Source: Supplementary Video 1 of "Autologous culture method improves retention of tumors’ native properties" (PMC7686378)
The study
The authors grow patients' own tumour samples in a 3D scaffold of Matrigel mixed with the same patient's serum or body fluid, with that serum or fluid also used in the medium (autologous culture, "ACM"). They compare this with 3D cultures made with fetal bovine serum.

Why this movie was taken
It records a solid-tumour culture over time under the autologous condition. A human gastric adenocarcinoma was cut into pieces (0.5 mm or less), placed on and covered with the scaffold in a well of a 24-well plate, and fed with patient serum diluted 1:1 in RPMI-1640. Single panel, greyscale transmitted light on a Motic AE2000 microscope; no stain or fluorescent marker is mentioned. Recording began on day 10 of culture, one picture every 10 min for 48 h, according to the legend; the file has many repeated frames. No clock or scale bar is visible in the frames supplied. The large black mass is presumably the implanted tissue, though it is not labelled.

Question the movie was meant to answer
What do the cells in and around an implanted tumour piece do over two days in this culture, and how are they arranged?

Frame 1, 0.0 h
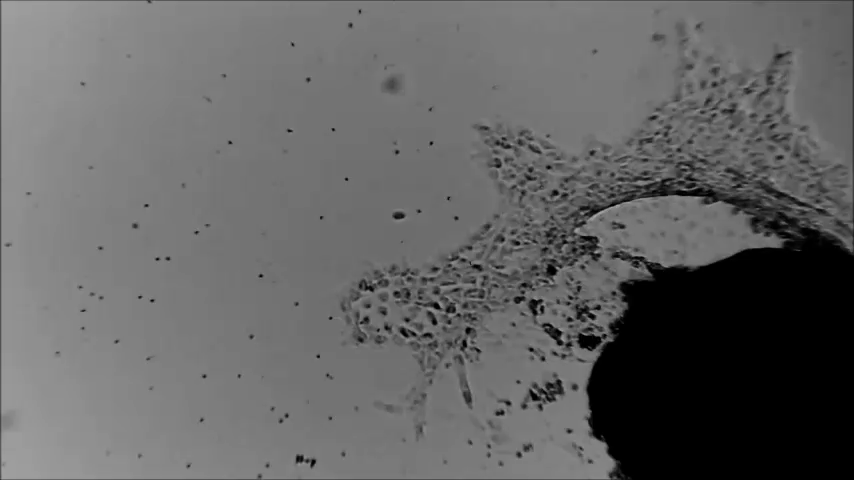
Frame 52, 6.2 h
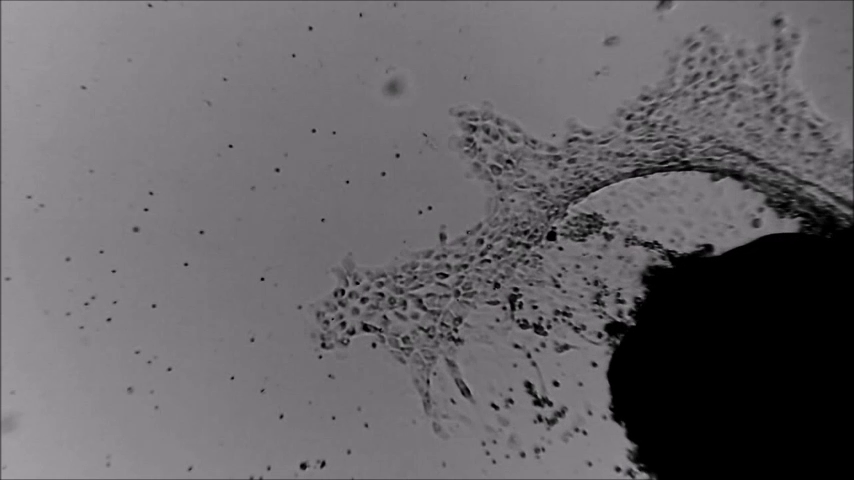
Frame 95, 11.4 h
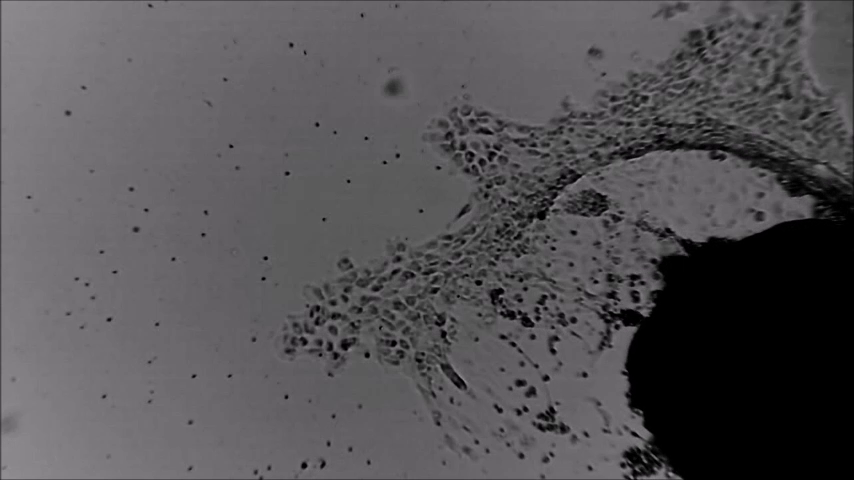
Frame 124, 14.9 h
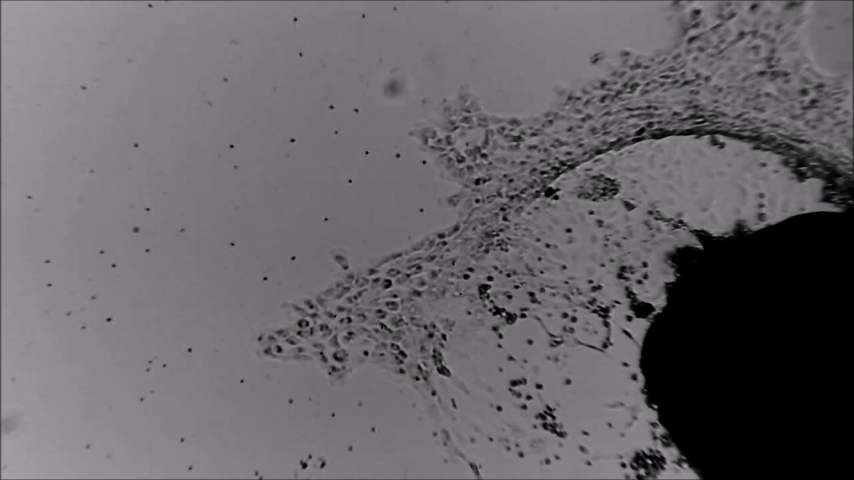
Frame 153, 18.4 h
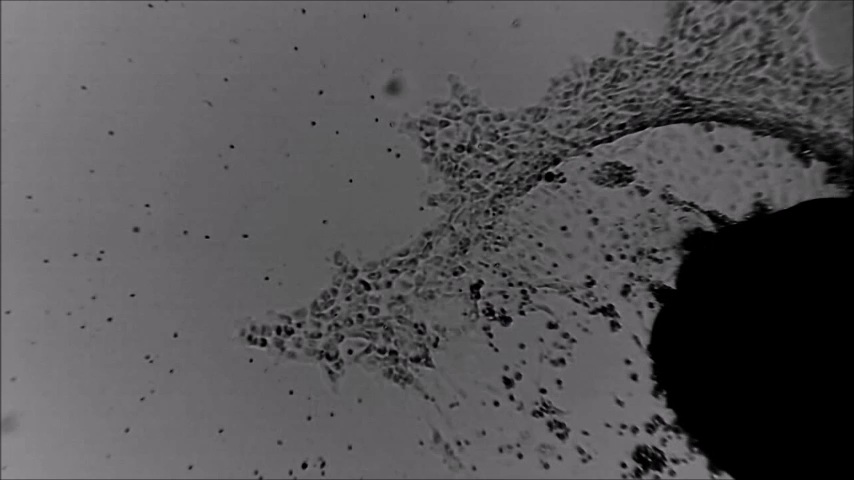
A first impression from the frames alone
Explant recedes at nearly constant speed while the blunt lobe slows, so the two motions look uncoupled. Seen: on the contact sheets the explant's near edge recedes by about the same distance in each quarter of the movie (slightly over 20 sheet pixels per 12 h, roughly 2-3 cell diameters). The blunt lobe tip advances nearly twice that in each of the first two quarters, then at about the explant's pace. The explant's upper margin also rises, toward the far outgrowth, which a fragment shrinking toward its own centre would not do. Inference: the explant is translating under a steady load, probably from the far outgrowth, and near-sheet migration does not set its speed. Scaffold creep or rotation of the explant remains possible. A tumour piece being hauled by its own outgrowth would be an unexpected result of this culture.

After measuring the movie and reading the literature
Implanted tumour piece shifts mostly as a unit
Over two days the one dark tumour piece in this film moves up and to the right, mostly as a unit and much farther than the gel specks nearby; what moves it cannot be told from this one view.

A piece of gastric tumour lies at the lower right of this film with a sheet of cells around its upper left side. No perturbation, bead gel or wider view exists, so what drives any motion is untested.

The first reader saw the piece withdraw at a steady pace while the nearest lobe slows. Both hold, with corrections. The piece's leftmost point moves 3.2-3.5 px/h in every quarter, although speeds at fixed rows and in short windows vary more. The lobe tip advances about 5.2, 5.3, 3.5 and 4.2 px/h: 1.5-1.7 fold faster at first, then 1.05-1.2 fold. Total speed of the piece falls by nearly a fifth at the end as its upward motion fades. Absolute timing is provisional, since only 111 pictures are distinct.

Is the piece moving or shrinking? Mostly moving. Of 118 rim patches, 72 could be tracked reliably, and 69 of those 72 went up and right. A simple shift overlays late outlines on early ones within a median of 1.3-3.2 px. The upper margin moves outward, whereas shrinkage with the same left-edge retreat would draw it inward. But it is not shown to be rigid: tracks scatter by 7-16 px and the last window contains some vertical shortening.

Does the gel carry it? Probably not wholly. Cells and debris beside it on the lower left move left or stay put. Yet only 7 of 20 long-tracked specks moved 4 px or less; most others drifted about 4-26 px, usually rightward toward the sheet. This is small beside the piece's 155 px, but it is not zero, and the gel at the upper right is out of view.

What moves it? The direction points to where a thick band of cells is joined to the piece at the start. Against direct hauling, the visible band parts from the piece and rises two to three times faster for much of the film. Any tow-line lies outside the picture. Rolling, slipping, gel creep or attraction to another of the 3-4 pieces per well remain possible. Steady speed does not prove steady load, and one lobe does not speak for the whole near sheet.

The passages and figures I read describe only cells leaving the implant; Figs 2-5 and S4-S5 were not opened. Cell-driven transport of larger bodies is known (opened; a check, abstract only). This is one explant in one movie, and the second movie has no explant. What is left as new is the instance, not a mechanism.

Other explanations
1. Compaction toward its own centre as main cause, 8%. For: left and lower-left edges recede; 7% vertical shortening in the last window. Against: the upper edge moves outward. A contribution is not excluded because most of the explant is off frame.
2. Scaffold creep carrying the explant, 15%. For: specks drift right, toward the sheet, late in the film. Against: drift is mostly 4-26 px against 155, largest near the lobe tip, and lower-left debris is not carried along. Gel at the upper right and under the piece is not visible.
3. Rolling or tilting of a thick lump, 15%, could coexist. For: small fitted in-plane rotation, scatter among rim tracks, rim details that change. Against: many rim bumps persist for 14 h. No depth information.
4. Passive slip, settling, or push by cells in the wake, 15%. For: spindle cells fill the wake. Against: nothing decisive.
5. Attraction or fusion toward another of the 3-4 pieces per well. None visible; untested; overlaps with hauling.
6. Stage or camera drift: excluded between the early pictures and the last step, because left-edge dust stays within 1 px and distant specks nearly so.
These driver figures overlap and need not sum to one.

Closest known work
Nearest paper opened: PMC13248798 (passages). Substrate-attached migrating cells translate and rotate cell-microgel aggregates. Same: crawling cells move a larger body. Differs: engineered aggregates rather than a patient tumour piece beside a large sheet. Left as new: only the instance, a human gastric tumour fragment shifting in autologous scaffold, seen once with cause untested.
PMC8786814 (opened by passages): theory of cohesive monolayers that move as a whole when traction is uneven. Differs: imposed stiffness gradient, no explant.
PMC10483614 (abstract opening only): cancer cell clusters show collective directional migration and distant clusters coalesce in 3D through multicellular outgrowths. Probably the closest in biology, but not opened.
PMC11360141 (abstract opening only): leader rows pull followers in Xenopus mesendoderm explants.
PMC11078555 (abstract opening only): matrix contraction measured around spheroids and breast and cervical tumour explants.
From memory, not found by search: 'running spheroids', aggregates that spread asymmetrically and migrate as a whole.

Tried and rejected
Unbounded similarity fit of the rim collapsed to a point. Bounded scale fits ran to the limit in one pair and mostly had worse residuals. Affine and similarity fits of rim tracks have rms 6-15 px and change sign, so give no reliable contraction or rotation. Band tracking at x=700 and 760 jumps to other dark features; only x=803 is used. First tip segmentation catches specks. Summed phase correlation on speck boxes and on the dust box is unreliable once cells enter. Particle-tracking runs in checks gave no output and a check stopped early; a check replaced them. My first draft said far specks move about 1-3 px; the recount in a check shows this holds for only a minority of the 20 tracked, and the claim is narrowed.

